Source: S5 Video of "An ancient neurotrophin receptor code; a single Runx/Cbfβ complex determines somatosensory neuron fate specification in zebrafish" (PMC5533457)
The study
The authors study Runx transcription factors and their cofactor Cbfβ in the sensory neurons of zebrafish larvae, using runx1, runx3 and cbfb mutants, gene expression and behavioural tests.

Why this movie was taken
It belongs to a set of six comparing wild-type and runx1 mutant larvae given vehicle, the irritant AITC (mustard oil), or touch on the tail. This one is a wild-type larva given touch, the mechanical stimulus, applied with fishing line 0.018 cm in diameter. The larva is embedded in 1.5% agarose at the bottom of a well of medium, with the agarose around the tail cut away so the tail is free; the head is held. Age is 3 dpf in the methods and figure legend but 5 dpf in the results text. Filmed with a video camcorder at 60 frames per second; the file's playback speed is not stated. Ordinary colour video, one panel with black side bars, no fluorescent marker, no printed clock or scale bar. Responses were scored by eye.

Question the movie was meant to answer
What, if anything, does the larva's tail do when it is touched, and when?

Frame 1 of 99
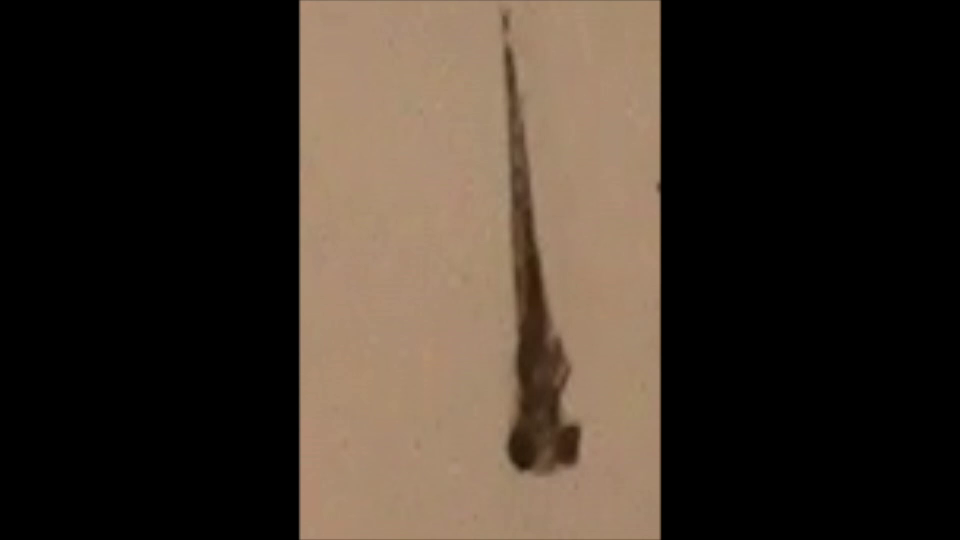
The larva is at rest, its sensory and motor circuits ready but not visibly engaged: the trunk and tail lie almost straight behind the head, with no bend to suggest that muscle on one side is shortening more than the other. Melanin marks the two eyes and darkens the trunk, which tapers to the tail tip; the flap behind the head is probably a pectoral fin. Agarose holds the head, so contraction of the axial muscle should show up as bending of the freed tail rather than swimming.

From other work, touch on the tail skin is detected by free endings of Rohon-Beard neurons and, increasingly at this age, dorsal root ganglion neurons, some using the mechanically gated channel Piezo2b. Their axons excite spinal interneurons and, through ascending pathways, hindbrain reticulospinal neurons, including the Mauthner cells. Motor neurons then contract the myotomes on one side while crossed inhibition silences the other, producing a fast bend within tens of milliseconds, often followed by alternating beats.

The touch tests this whole pathway in a larva with normal Runx1, and the tail bend is only its final output. The fishing line is not recognisable here, so this frame serves as the unstimulated baseline.

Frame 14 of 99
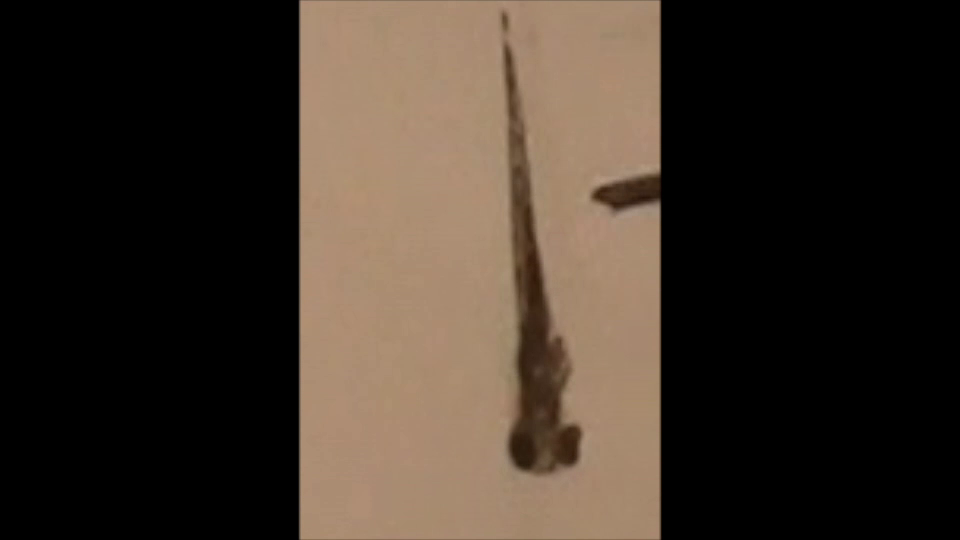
The larva stays at rest while the fishing line approaches its flank, so the motor circuits have still produced no visible output. The trunk and tail keep the same straight line and the head is unmoved, with no sign of one-sided myotome contraction. The line's tip is now alongside the mid-trunk to tail region but still several tail widths from the skin, so the touch-sensitive endings have not yet been pressed.

The larva has other ways to sense an approaching object: from other work, lateral line hair cells detect local water flow and the eyes detect looming shapes, and both can drive escape through the hindbrain. Here any such input is apparently too weak to trigger a bend, perhaps because the approach is slow or, if the larva is 3 dpf, because visual escape is immature. This stillness makes it easier to attribute a later bend to contact, though it cannot exclude subthreshold activity.

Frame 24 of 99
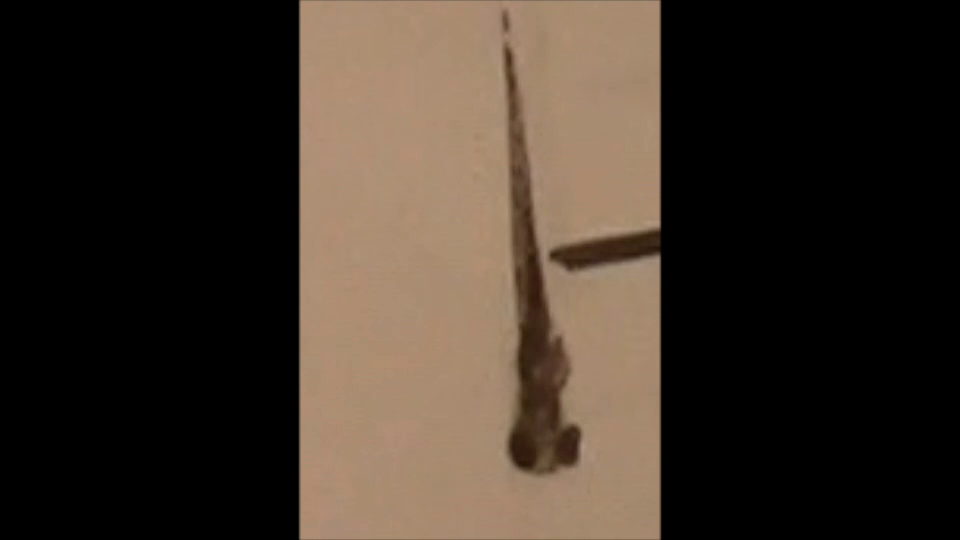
The larva still makes no motor response, although the fishing line has come to within about half a trunk width of its flank. Trunk and tail keep the same straight line through the whole advance, so no myotome contraction on either side is strong enough to bend the body. A gap of medium remains between tip and skin, so the Rohon-Beard and dorsal root ganglion endings there have probably not yet been deformed.

This strengthens the earlier point that approach alone is not enough. From other work, posterior lateral line neuromasts along the flank detect nearby water movement, and this signal should grow as the line gets closer. If their hair cells are responding, the input is apparently staying below the threshold for escape. The line has also shifted headward and now faces the mid-trunk, so contact here would press skin of the trunk rather than the tail tip.

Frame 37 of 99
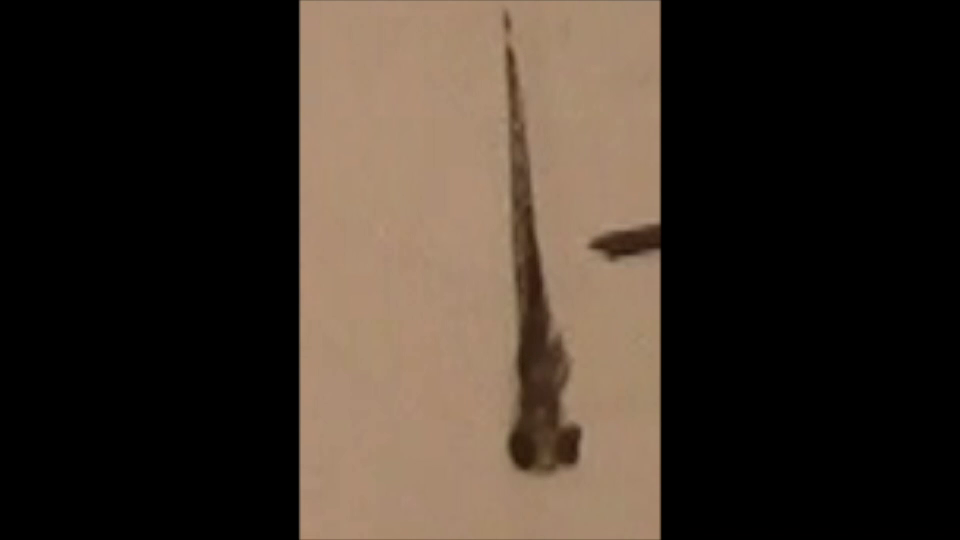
The larva remains at rest through a second close pass: the fishing line backs off, returns around frame 29 to about a third of a trunk width from the flank, then retreats to about two trunk widths. No contact is visible, so the Rohon-Beard and dorsal root ganglion endings have probably still not been pressed. The trunk and tail stay straight and the head does not turn, so neither side's myotomes produce a visible contraction during either pass or the withdrawal.

This weakens the idea that the close approach had triggered a response that simply had not appeared yet. In other work, larval escape bends begin within tens of milliseconds of an effective stimulus, and even a slower response would have had several frames to develop here, though the unknown playback speed prevents exact timing. The line's back-and-forth movement must stir the nearby water, so lateral line hair cells may be signalling, but without recruiting a visible motor response. The larva also makes no spontaneous tail flick, which keeps the baseline quiet for the touch itself.

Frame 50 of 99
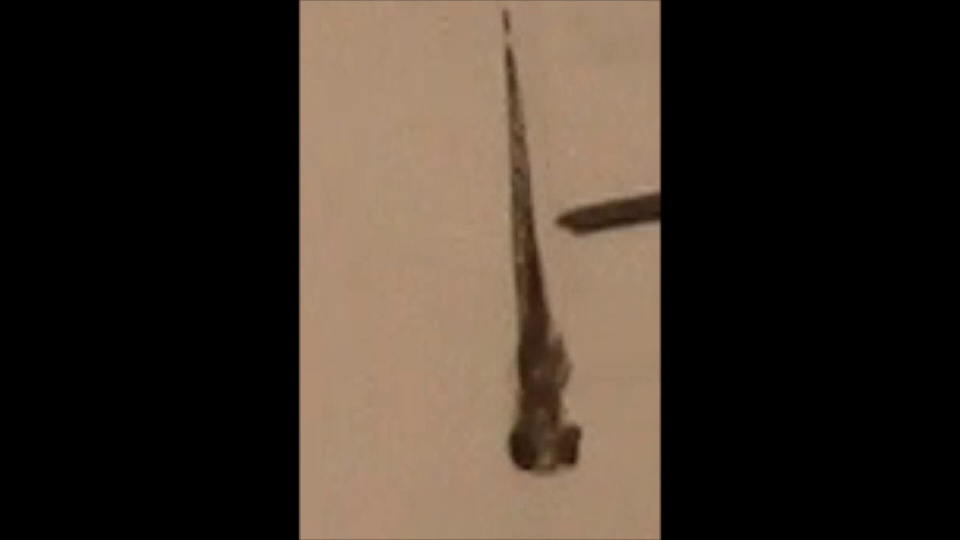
The larva still makes no motor response as the fishing line, after hovering about two trunk widths away, begins another approach and closes to just under one trunk width from the flank. Its body keeps the same straight line and its head the same position, so neither side's myotomes contract enough to bend it. Medium still separates the tip from the skin, so the Rohon-Beard and dorsal root ganglion endings have probably not been pressed.

This approach follows two closer passes that also drew no response, which makes it less likely that the first quiet pass was chance. It also gives no sign that those passes sensitised the escape circuit, at least at this distance. Lateral line or visual habituation could help keep the larva quiet, but no earlier response was seen to fade, so input that never reached threshold is the simpler guess. The tip now faces slightly more tailward skin than before, near the middle of the body behind the head.

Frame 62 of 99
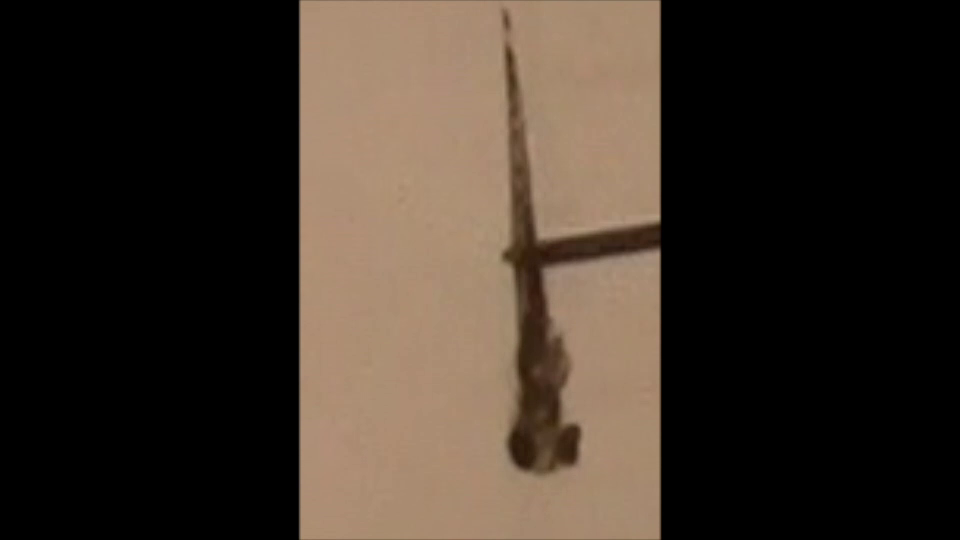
The larva still holds its trunk and tail straight, even though the fishing line now overlaps its body. The line first reaches the flank around frames 57 and 58, when the trunk darkens at that level as if the tip shows faintly through it; it then backs off to the flank edge and finally lies right across the mid-trunk, with the tip showing on the far side. Neither the myotomes nor the head visibly responds.

This may be the first contact, but a view from one direction cannot show whether the line presses the skin or passes above or below it. The trunk is not pushed aside or dented, so any force on the Rohon-Beard and dorsal root ganglion endings is probably small. The first overlap produced no bend over the next few frames, which suggests that it missed the skin or was too weak to recruit the escape circuit. In other work, Rohon-Beard input from several cells at once drives the turn away from touch, whereas a single cell drives a turn toward it (PMC4904276), so a light graze might not drive the usual turn away. The full crossing is too recent to judge, because sensory firing, spinal and hindbrain relay and muscle contraction together take some milliseconds to tens of milliseconds in other work. A bend in the next frames would point to this crossing as the effective touch.

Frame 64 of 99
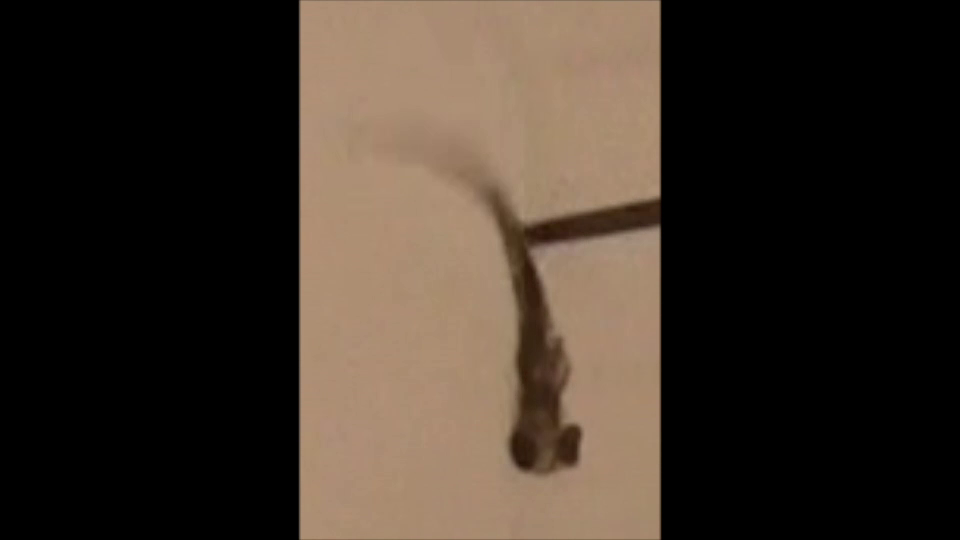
The larva now fires its motor response: within one frame step it goes from straight to a deep bend away from the fishing line. The myotomes on the flank opposite the line must be shortening while the touched side is inhibited or relaxed. The line slid slightly tailward across the trunk just before the bend, so this crossing probably pressed the sensory endings hard enough, as the last note anticipated. A push alone cannot explain the bend, because the tail beyond the contact sweeps through nearly a right angle, fast enough to blur, while the line moves little.

From other work, tail touch can activate the Mauthner cell on the stimulated side, whose crossed axon excites motor neurons on the other, producing such a bend. Spinal circuits or other reticulospinal neurons could also contribute; the movie cannot separate them. The embedded head barely moves, so the contraction appears mainly in the freed tail.

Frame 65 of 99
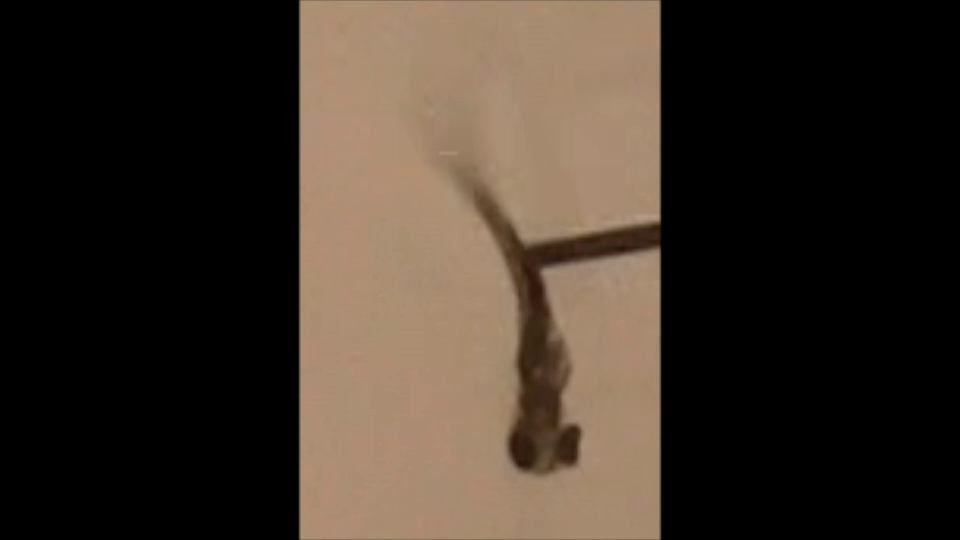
The larva's response has moved past its first deep bend: the far tail has swung part of the way back toward the body axis, while the trunk and near tail still lean away from the fishing line. The near tail leans a little further than before, so the body is not simply relaxing all at once. Myotomes on the bent side are probably still active or only beginning to relax near the contact, while further back they have released or the opposite side is starting to pull. Elastic recoil and water drag on the thin tail could give a similar shape.

In other work, a counterbend follows the first bend as crossed spinal inhibition hands activity to the other side. The tail has not crossed the axis here, so a counterbend is not yet shown. Its wide blur means it is still moving fast, and at 60 frames per second a whole beat could fall between frames. The line has slid headward and still meets the flank, so continued contact may add sensory drive and help hold the trunk aside.

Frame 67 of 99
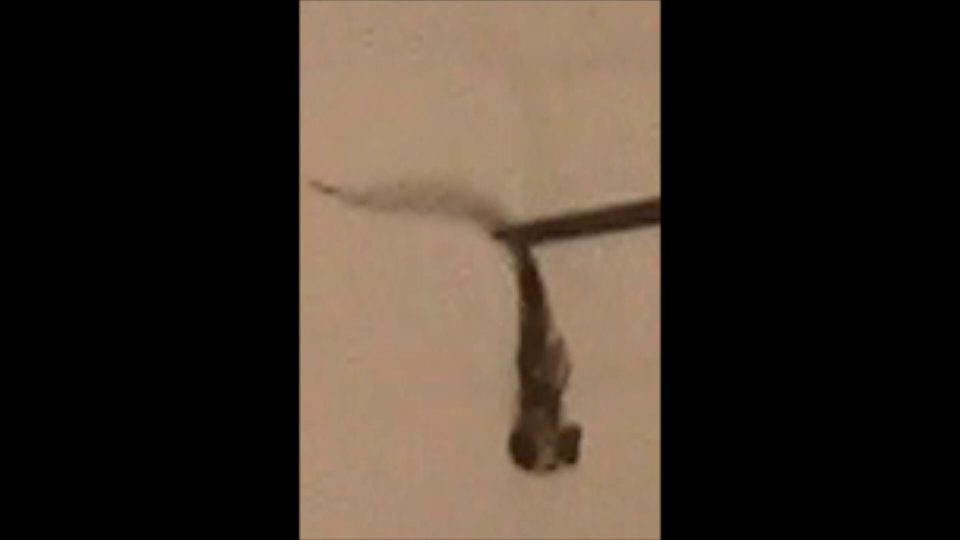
The larva beats its tail again instead of settling, so the touch has set off repeated motor output rather than a single flick. The far tail first swings back as a wide, faint smear that crosses the body axis and reaches more than a tail width onto the touched side, while the trunk ahead of it is still bent away at the fishing line. One frame later it lies nearly at right angles, again away from the line. Myotomes opposite the line have therefore probably contracted a second time, since passive recoil would not drive the tail back out.

The brief swing onto the touched side is probably a first, weak counterbend. In other work, spinal circuits alternate the two sides through crossed inhibition, and the timing here fits that, but the smear is too faint to show how far the tail itself bent, and overshoot of the recoiling tail could contribute. The line, around which the tail seems to hinge, may have limited it.

In the second bend the tip is sharp while the mid-tail is blurred, so the tip is nearly stationary as the segments ahead of it still move. This fits a bend travelling tailward, with water drag making the tip lag. Continued contact could also be re-triggering the sensory endings.

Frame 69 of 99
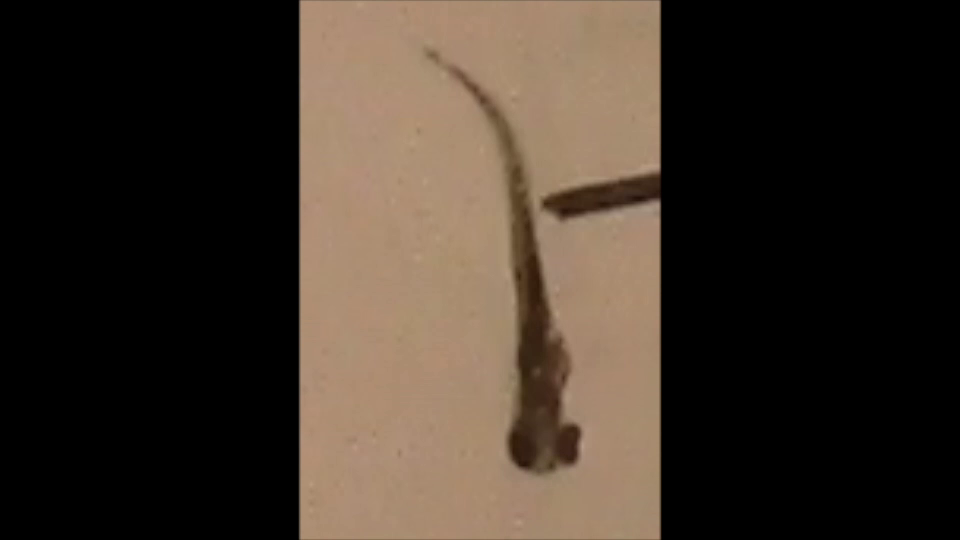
The larva is coming out of its second large bend. The far tail has swung back from nearly a right angle, leaving a smooth curve away from the fishing line in the rear half, while the trunk ahead of it is almost straight. The myotomes near the contact have probably relaxed, while those further back may still be contracting. That fits a bend travelling tailward, but water drag on a passively returning tail could leave the same curve. The video repeats a frame just before this return, so the tail's apparent pause is not evidence of a held contraction.

The line has pulled clear of the flank, and the sharp hinge beside it has gone, which supports the idea that contact shaped that hinge. Direct pressure on the sensory endings has probably ended, so a further bend would suggest that the spinal and hindbrain circuits outlast the touch. The tail is much less blurred, suggesting slower movement, and in this step it does not cross to the touched side.

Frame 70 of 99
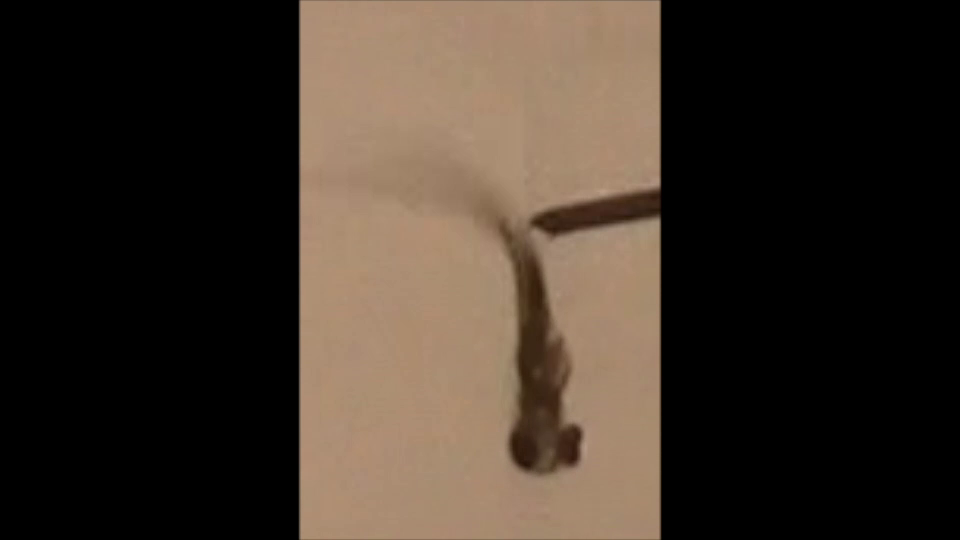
The larva makes a third large bend, so its motor circuits are still driving the tail after the fishing line had pulled clear. From the shallow curve, the tail swings back out to roughly a right angle away from the line, its rear half smeared into a faint fan. Such a fast outward swing from a relaxing posture needs renewed contraction of the myotomes opposite the line, not recoil.

This supports spinal and hindbrain activity outlasting the touch. In other work, a brief touch can start a bout of several beats sustained by spinal rhythm circuits. The line's tip has moved headward and lies very close to the flank again, so a brief second contact between frames could also have re-triggered the sensory endings.

The bend again begins near the tip of the line although a narrow gap seems to remain, which weakens my earlier view that contact shaped the hinge; local contraction, or perhaps the agarose edge, could set it. All three large bends go away from the line, with only one faint swing onto the touched side between the first and second, so opposite beats are either weak so far or partly lost between frames.

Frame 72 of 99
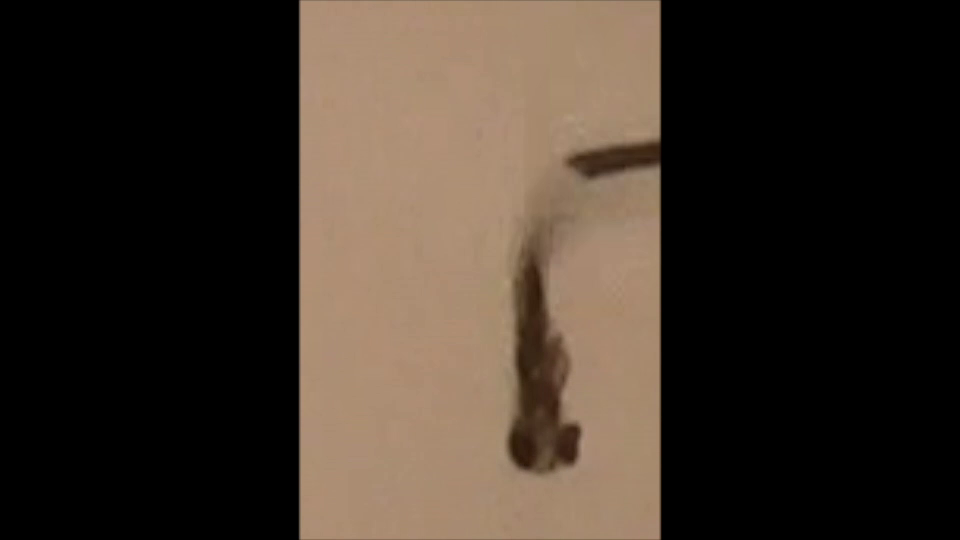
The larva now bends strongly toward the fishing line, so its motor output has switched sides and the response is clearly a two-sided tail beat. The tail first returns to near the body axis with its tip curving toward the line, then a frame later its rear half is a broad smear on that side. Passive recoil should slow near straight, so myotomes on the touched flank have probably contracted while the opposite side relaxed. The line cannot have pushed the tail toward itself.

In other work, crossed inhibitory spinal interneurons produce this alternation. It is much larger than the faint swing to this side after the first bend, and it strengthens the reading of that swing as a counterbend rather than overshoot. Earlier opposite beats may have been held back by the line or have fallen between frames.

The tip of the line touches or nearly touches the flank as the trunk straightens, so renewed sensory drive remains possible. The line then lies farther tailward and clear of the trunk, moved by the hand or perhaps knocked by the tail.

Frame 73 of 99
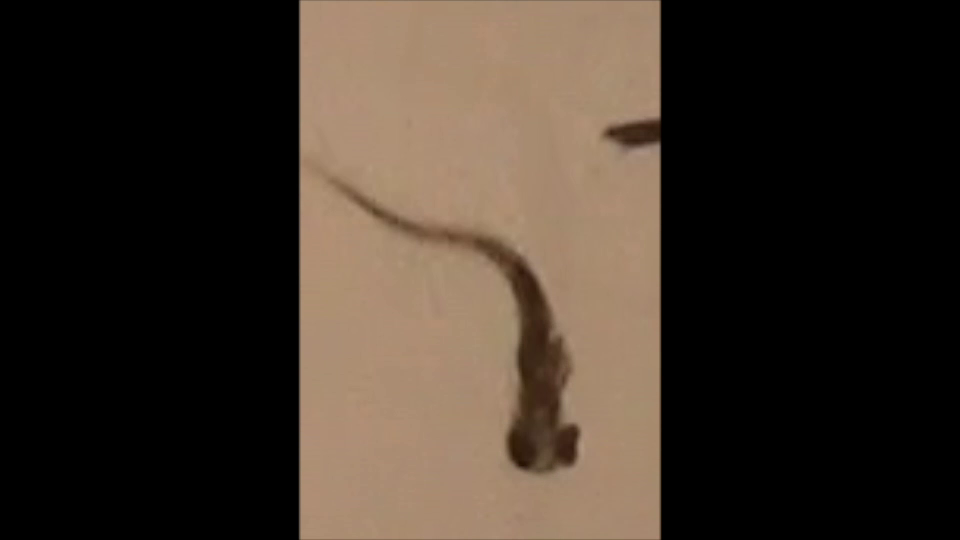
The larva's motor output switches sides again: within one frame step the tail goes from its smear toward the fishing line to a large bend away from it. Myotomes opposite the line have probably contracted as those on the touched flank were silenced, completing a visible left-right-left alternation.

The body now forms an S. The trunk and near tail curve away from the line, while the far tail curves the other way. This is the clearest support so far for a wave travelling tailward, with the far segments still carrying the previous bend; in other work, motor neurons fire later toward the tail. Water drag on the thin tail probably adds to the lag.

The line is now well clear of the body, so a push cannot explain this beat, and a self-sustaining spinal rhythm becomes more likely. The tail could still have brushed the line during the last beat and renewed the sensory drive. The smooth arc forms without contact, so muscle alone can produce the bend, though contact may have sharpened the earlier hinge.

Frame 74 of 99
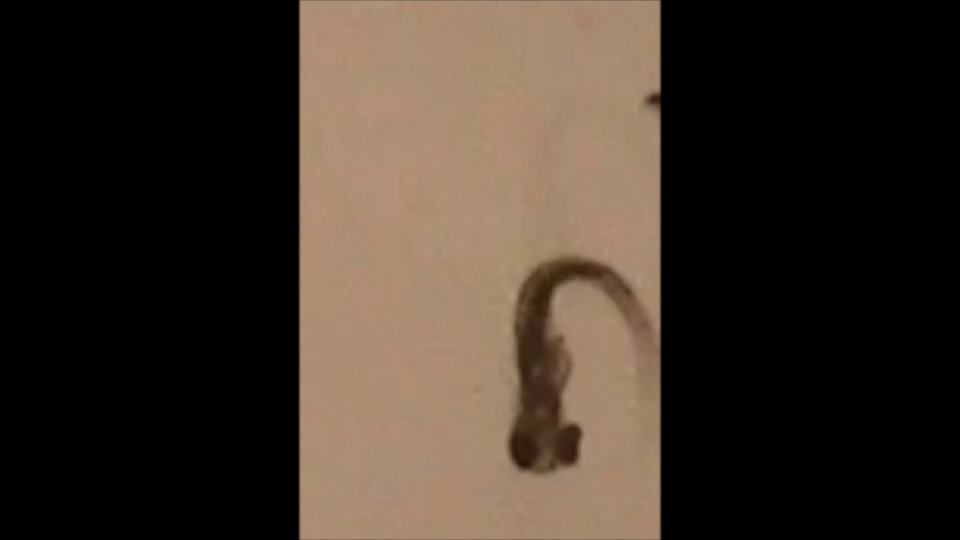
The larva's motor output switches sides once more and produces its strongest bend so far: within one frame step the S-shape gives way to a deep C toward the touched flank, with the tail doubled back alongside the head. Myotomes along much of that flank have probably shortened together while the opposite side was silenced, because recoil from the last bend would carry the tail only to about straight.

The fishing line has almost left the field and was already clear of the body one frame earlier, so neither a push nor fresh contact readily explains this beat. That strengthens the case for spinal and hindbrain circuits outlasting the touch.

In other work, a C-bend like this usually opens a Mauthner escape. Here it comes late, so it could be a second escape command, perhaps set off if the tail brushed the line, or the stronger, struggle-like bending seen in restrained larvae. Freedom from the line may also have allowed the fuller bend. The far tail is faint and blurred, so it is still moving fast.

